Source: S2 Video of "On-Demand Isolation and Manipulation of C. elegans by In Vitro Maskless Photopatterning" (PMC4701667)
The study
The authors use a projector-based microscope to shine UV patterns onto a light-curable hydrogel (PEG-DA) on NGM agar plates, building small structures around live C. elegans during imaging.

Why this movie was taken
It belongs to the part on parts that are not attached to the plate. Two C. elegans worms are confined in liquid inside a hydrogel frame enclosing a simple hinge-pin mechanism: a free-floating lever (also called the hinge) fabricated around a round pin that is anchored to the agar. The file caption says "free floating pin", but the text says the lever floats and the pin is fixed. The view is a single panel of transmitted-looking white light in colour; there is no fluorescent marker, so colours report nothing specific. The enclosed area is millimetre-scale. Strain, worm age, frame interval and exact scale are not stated for this movie, and no clock or scale bar is visible in the frames supplied. The paper does not say whether plate and camera stayed still.

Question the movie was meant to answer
How do the worms move inside the frame, do they contact the lever, and does the lever's position relative to the frame change?

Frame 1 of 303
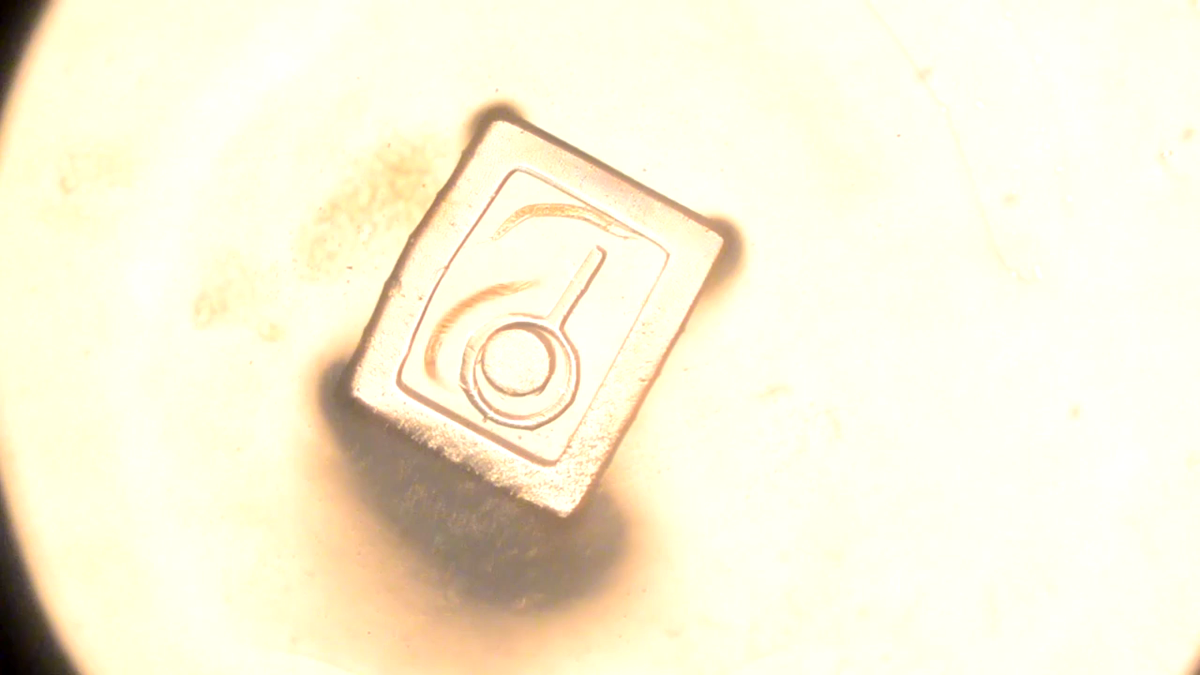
Two C. elegans share a small pool of liquid walled in by hydrogel, together with a lever whose ring sits loosely around a pin fixed to the agar. Each worm moves by bending: motor neurons in the nerve cords excite body-wall muscle on one side while relaxing the opposite side, and the pressurised body and elastic cuticle turn that contraction into a smooth curve. In other studies, worms on agar crawl with S-shaped waves, whereas worms in liquid swim by alternating longer, C-shaped bends, typically at one to two per second. At this scale viscous drag dominates, so the lever should move only while a worm pushes it or drives fluid past it, and should not coast afterwards.

Here both worms hold a single broad arc, as expected of swimmers, though one frame cannot show a beat. One lies along the short wall beyond the lever's free tip; the other curves around the ring, between it and the long wall. This second worm is smeared, probably because it is moving during the exposure, though it could be out of focus. Neither clearly touches the lever. The arm points toward the first worm's end of the chamber, and the uneven gap around the pin shows that the ring has room to shift as well as rotate. This is the starting position for judging any push.

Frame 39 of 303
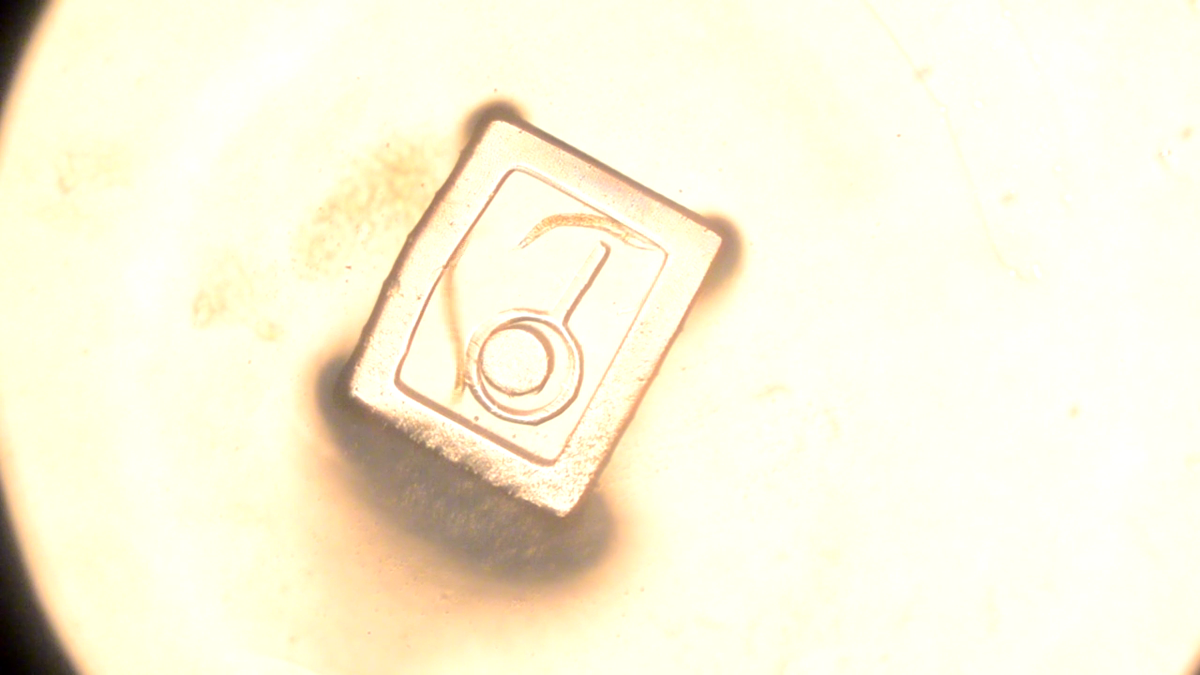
The worm beside the ring is swimming: its body-wall muscles on opposite sides take turns contracting, so the whole body flips from one broad bend to the other. It bows toward the long wall, passes through a nearly straight or shallow S shape, then bows against the ring, and returns to the wall side. A beat takes about 16 frames. Each new bend appears first at the end lying between ring and corner and then spreads toward the other end, so muscle is probably recruited in that order. This supports motion as the cause of its smear.

Squeezed between wall and ring, this worm meets the ring's edge on every reverse bend, and one end lies beside it now. The lever moves at those same moments, at about frames 7–13 and 23–30: it rocks 2–3 degrees back and forth while the ring shifts toward the arm's free tip and away from the swimmer, by about a twentieth of its width in all. The shift stays but almost no net rotation is left. That timing makes the swimmer the likely driver, by direct pressing, though liquid squeezed against the ring could contribute.

The other worm keeps the same arch while edging along the short wall toward the corner, and shows no beat of its own.

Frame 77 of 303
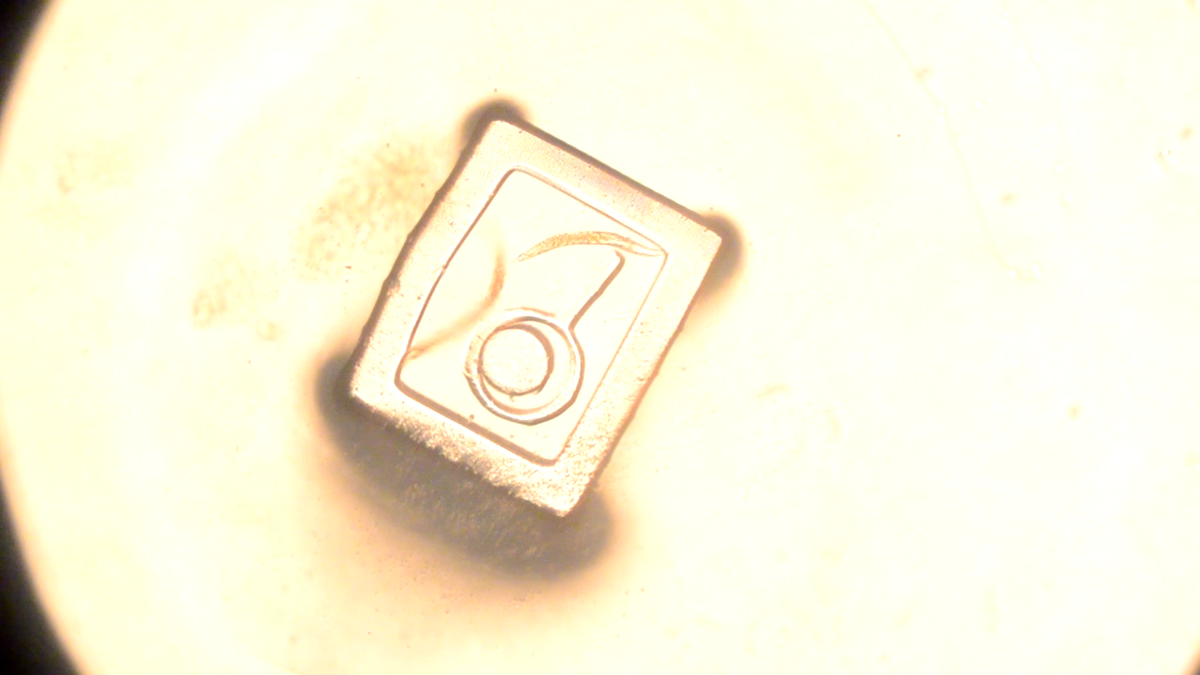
The swimming worm keeps beating in place at about 16 frames per beat, its opposing body-wall muscles flipping it from a bow against the long wall to one facing the ring. On each reverse bend its body meets the ring's edge, first near the end by the corner and then at midbody, although overlap in depth can't be excluded.

The lever now clearly rotates, and it does so once per beat. Its arm turns at about frames 40–45, 57–61 and 72–77, adding up to about 7 degrees toward the opposite long wall, while the pin stays put. Each turn accompanies the swimmer's bow toward the ring. The second and third begin with a slight turn the other way, of one to two degrees, as the worm first meets the ring. Between turns the arm hardly moves, as expected of a free part damped by viscous liquid. The swimmer is therefore the likely driver, pressing the ring off-centre or sweeping liquid against the arm.

The other worm's arch moves off the short wall until its body lies against or over the arm's tip, but its largest move, around frames 46–52, falls while the lever is still, and a gap opens again as the arm turns away. It is then rocked to and fro at about the swimmer's beat, probably by flow. A push from this worm is therefore unlikely to explain the turns.

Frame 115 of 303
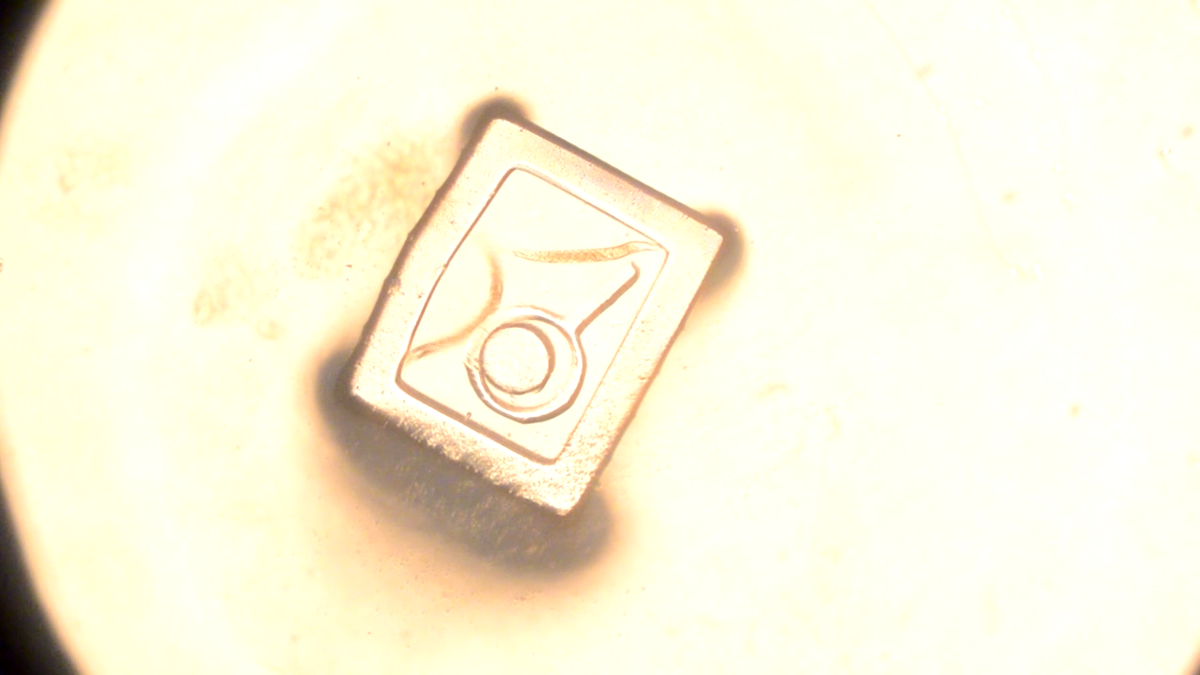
The swimmer repeats nearly the same stroke: it bows against the long wall, then its opposite body-wall muscles bend it toward the ring, and then it passes through a shallow S. Similar postures now recur about every 19 frames, against about 16 earlier, so the motor rhythm has slowed a little. Its midbody again meets the ring's edge on each reverse bend.

The lever's arm turns twice more toward the opposite long wall, by about 4 degrees each time, at about frames 89–96 and 109–115, and rests almost still in between. Both turns happen as the swimmer's bow rolls along the ring's edge and its far half sweeps toward the arm. That timing keeps the swimmer as the likely driver, although the movie can't separate pressing on the ring from liquid swept against the arm.

The other worm's arch straightens and begins to sag into the space left by the retreating arm, with its body just beside the tip. It changes gradually rather than in time with the turns, and a thin gap remains in the current view, so it is more likely following the arm than pushing it. Its sharper image fits slow movement, probably from a gradual change in muscle tone or from being carried by the swimmer's flow.

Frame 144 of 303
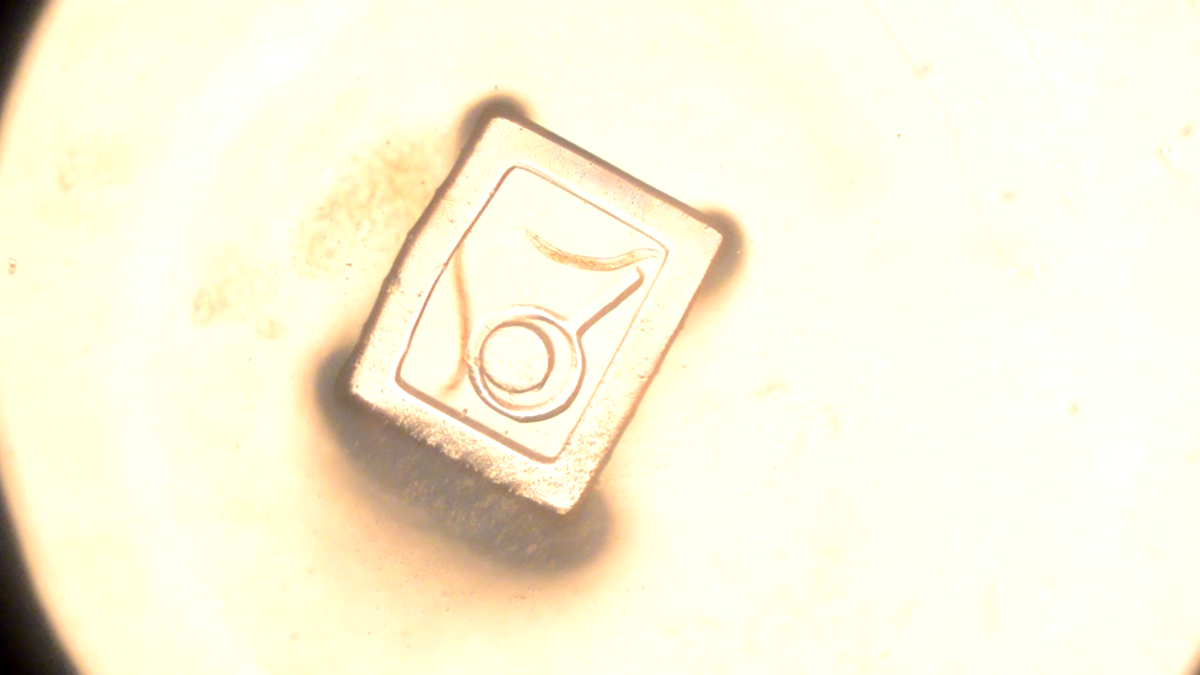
The slower worm has now reversed its curve: its body bows toward the lever, where earlier it arched toward the short wall. One end stays near the corner and the bend deepens gradually over more than one of the swimmer's beats, probably as body-wall muscle shortens on the side facing the short wall. Then, at about frames 141–143, its free end flicks back toward the short wall within two or three frames. So quick a change suggests a brief contraction of its own, although the swimmer is reversing at the same time and its flow could help.

The lever's arm makes one more turn of nearly 3 degrees, at about frames 129–134, which leaves it about 18 degrees from its starting angle with its tip close to the opposite long wall. The turn comes as the swimmer's bow meets the ring, like the earlier ones, and not with the slower worm's flick. The ring barely shifts around the pin.

The swimmer again alternates between wall-facing and ring-facing bends, with similar postures about 18 frames apart. Its reversals still start at the end beside the corner and spread toward the other end.

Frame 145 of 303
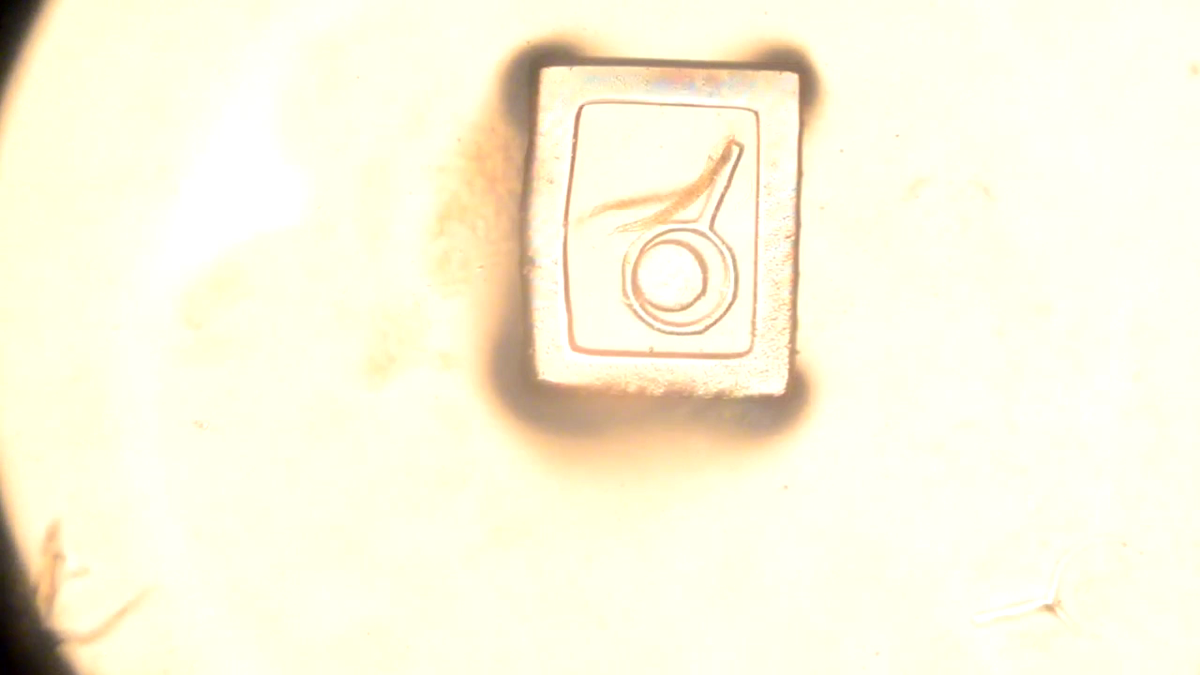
Both worms now probably lie together beside the lever's arm, on the side facing the long wall where the swimmer had been. Their bodies converge near the tip and fan apart toward that wall. They could not have changed places this far in one ordinary frame interval. The whole enclosure has also shifted and turned in view, so the recording probably has a cut of unknown length, with the plate or camera repositioned. The route the worms took and their rhythm across the gap are therefore lost, and I can't say which worm is which.

Measured against the frame, the arm keeps nearly its previous angle and the ring still sits off-centre around the pin. The apparent swing is thus mostly the turned view. The lever may have stayed put, or moved and returned unseen.

One or both worms appear to touch the arm, although overlap in depth is possible. Muscle-driven bends here could push the arm toward the opposite long wall. The smeared bodies suggest active movement, but a single frame can't show a stroke or a push.

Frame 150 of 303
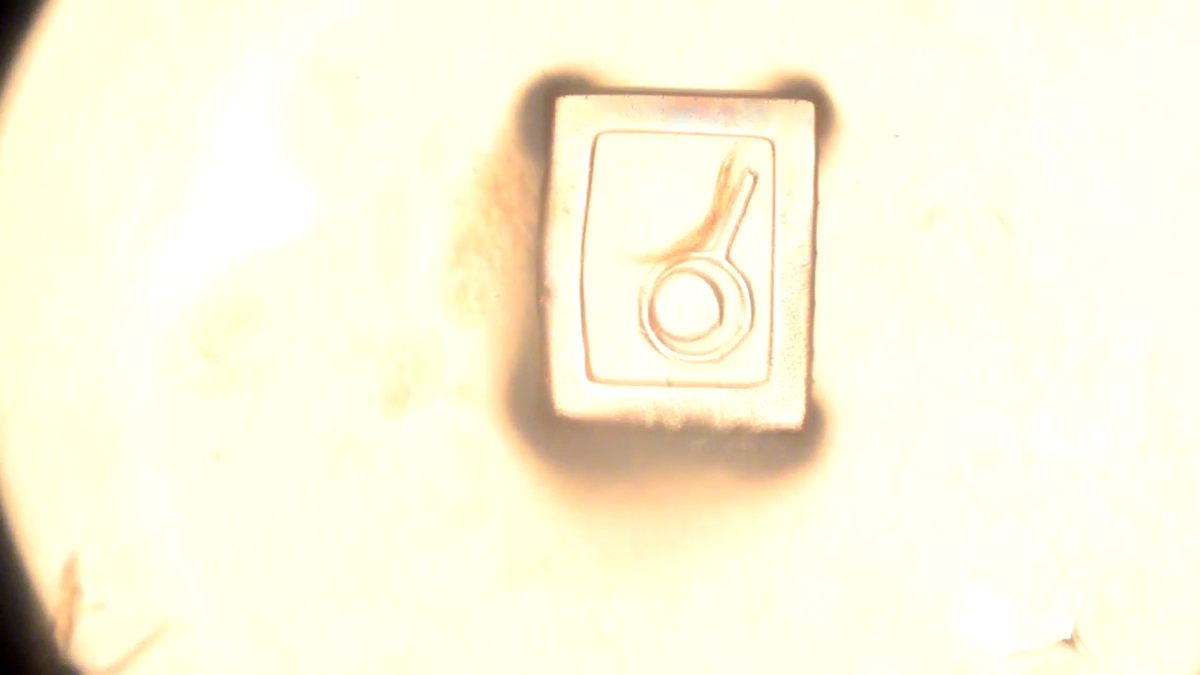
One worm swings down toward the lever while the other lies still beside it. The swimming worm's shallow S, with one end reaching toward the long wall, becomes a single bow facing the lever, probably as body-wall muscle shortens on its side facing away from the lever. Its far end sweeps down toward the ring while the opposite end lifts off the arm's tip toward the short wall. The second worm already holds a similar bow in the angle between arm and ring, so the swimmer's midbody settles against or over it until the two outlines merge. The whole enclosure also shifts in view, but the swimmer changes shape relative to its walls, so this is real bending.

The lever stays within about a degree of its place against the frame, although the moving view blurs several images. With the bodies pressed mainly toward the arm base, they have little leverage, and the second worm probably takes up part of the push.

The swimmer's bow comes to match its neighbour's curve, but that isn't shared beating: only one body has moved.

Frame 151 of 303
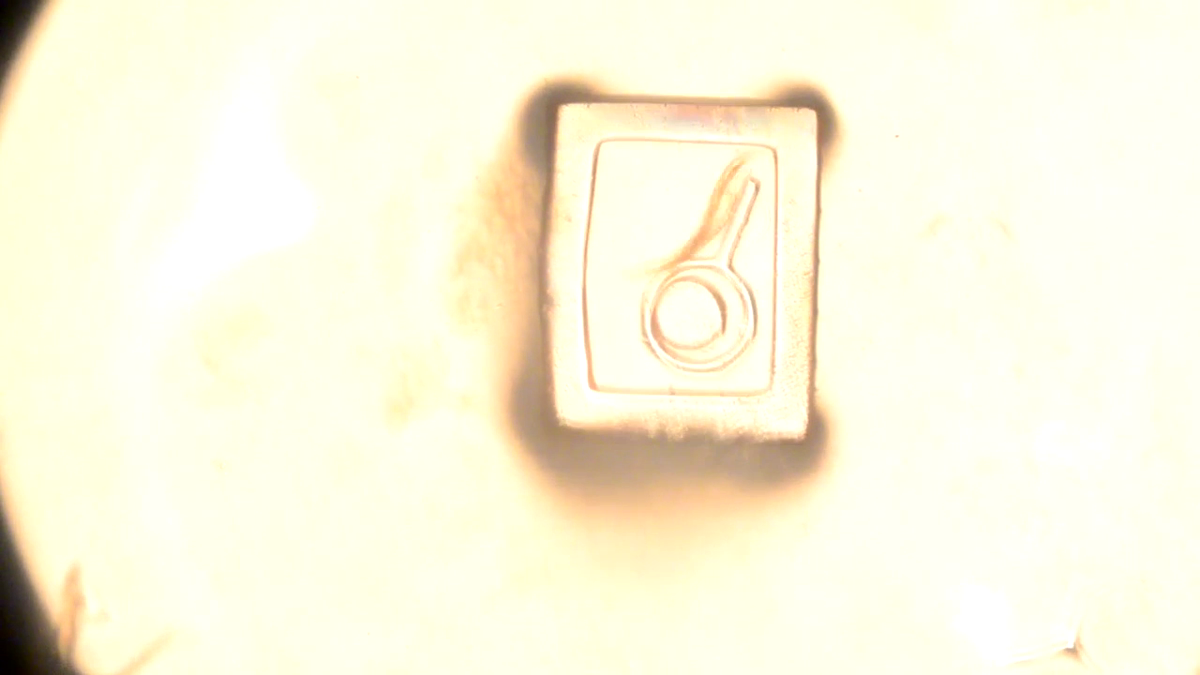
The swimmer is starting its return stroke. The single bend that pressed it into the corner between arm and ring opens into a shallow S within one frame. Near the arm's tip its body now bows the other way, toward the long wall, while nearer the ring it keeps a trace of the old curve. The body-wall muscle on the lever-facing side has therefore probably shortened near the tip first, with the new bend still travelling toward the ring. In other studies the bends of forward swimming run from head to tail [PMC4277086], so the head may lie near the tip, though backward swimming would give the opposite.

Two outlines part near the tip and merge toward the ring: the swimmer is peeling away from a neighbour that stays along the arm. The arm's angle and the ring's position hold against the frame in this brief, blurred interval, so the first part of the withdrawal doesn't visibly drag the lever back.

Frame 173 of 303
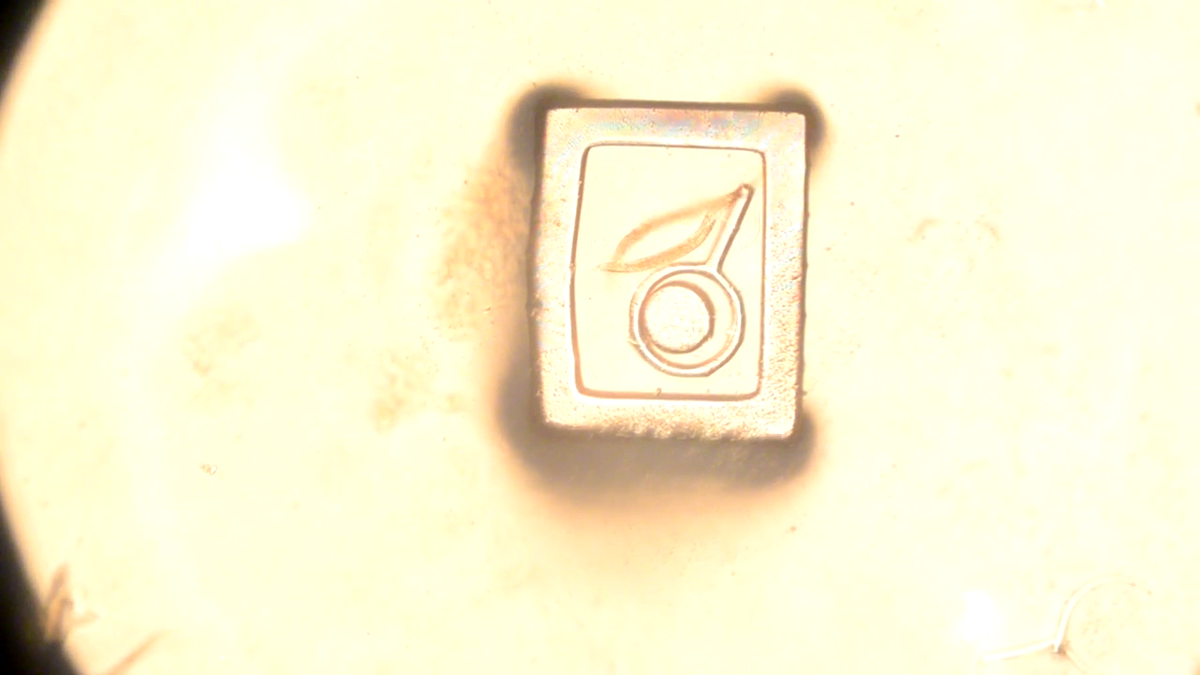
The two worms are behaving differently: one beats rapidly while the other holds a bow in the angle between the lever's arm and ring. The swimmer arches toward the walls, flattens until one end reaches the arm's tip, reverses to bow toward the lever, then repeats the arch, probably as opposing body-wall muscles alternate. Its postures recur every 15 frames, against about 18 just before the cut, though a possible change of identity prevents a claim that one worm sped up. The two worms aren't beating in synchrony here.

The sharper, slower worm keeps its curve while sliding away from the arm's tip toward the long wall, by weak movement of its own or by being dragged by its neighbour and the flow.

The lever moves with the swimmer's stroke. As the swimmer's end sweeps down onto or over the tip, at about frames 157–161, the arm turns roughly 3 degrees toward the opposite long wall. It slips back about a degree while the swimmer bows and pulls away, and is just starting to turn again now. A push at the tip has the best leverage, and this timing favours it, though overlap in depth or squeezed liquid can't be excluded. About 2 degrees of the turn remain.

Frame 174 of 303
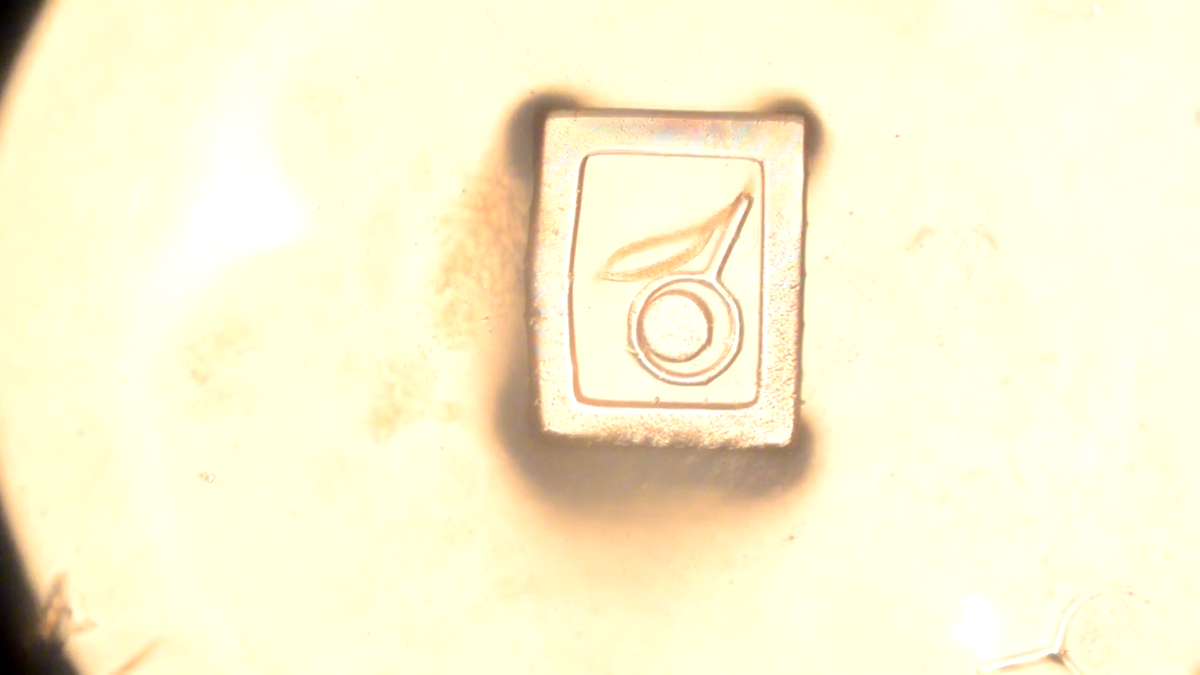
The swimmer is starting its return stroke, and the new bend appears first at the end by the arm's tip. There its body has swung from the old arch into a slight bow toward the lever, while the part farther out toward the long wall flattens but keeps its old curve, making a shallow S. Muscle on the side facing the walls has probably begun shortening near the tip while the opposite side is still shortened farther along. The stroke at frame 151 also reversed first near the tip, which supports waves running away from it. The head would then lie there if this is forward swimming. Alternatively, contact with the tip could be bending that end passively.

The slower worm holds its curve beside the arm base, so the swimmer's stroke isn't visibly dragging it in this interval. The swimmer's blurred end now overlaps the tip and extends past it toward the short wall, and the arm edges about half a degree farther toward the opposite long wall. So small a turn fits a light push from that end, but liquid moved by the stroke could do the same.

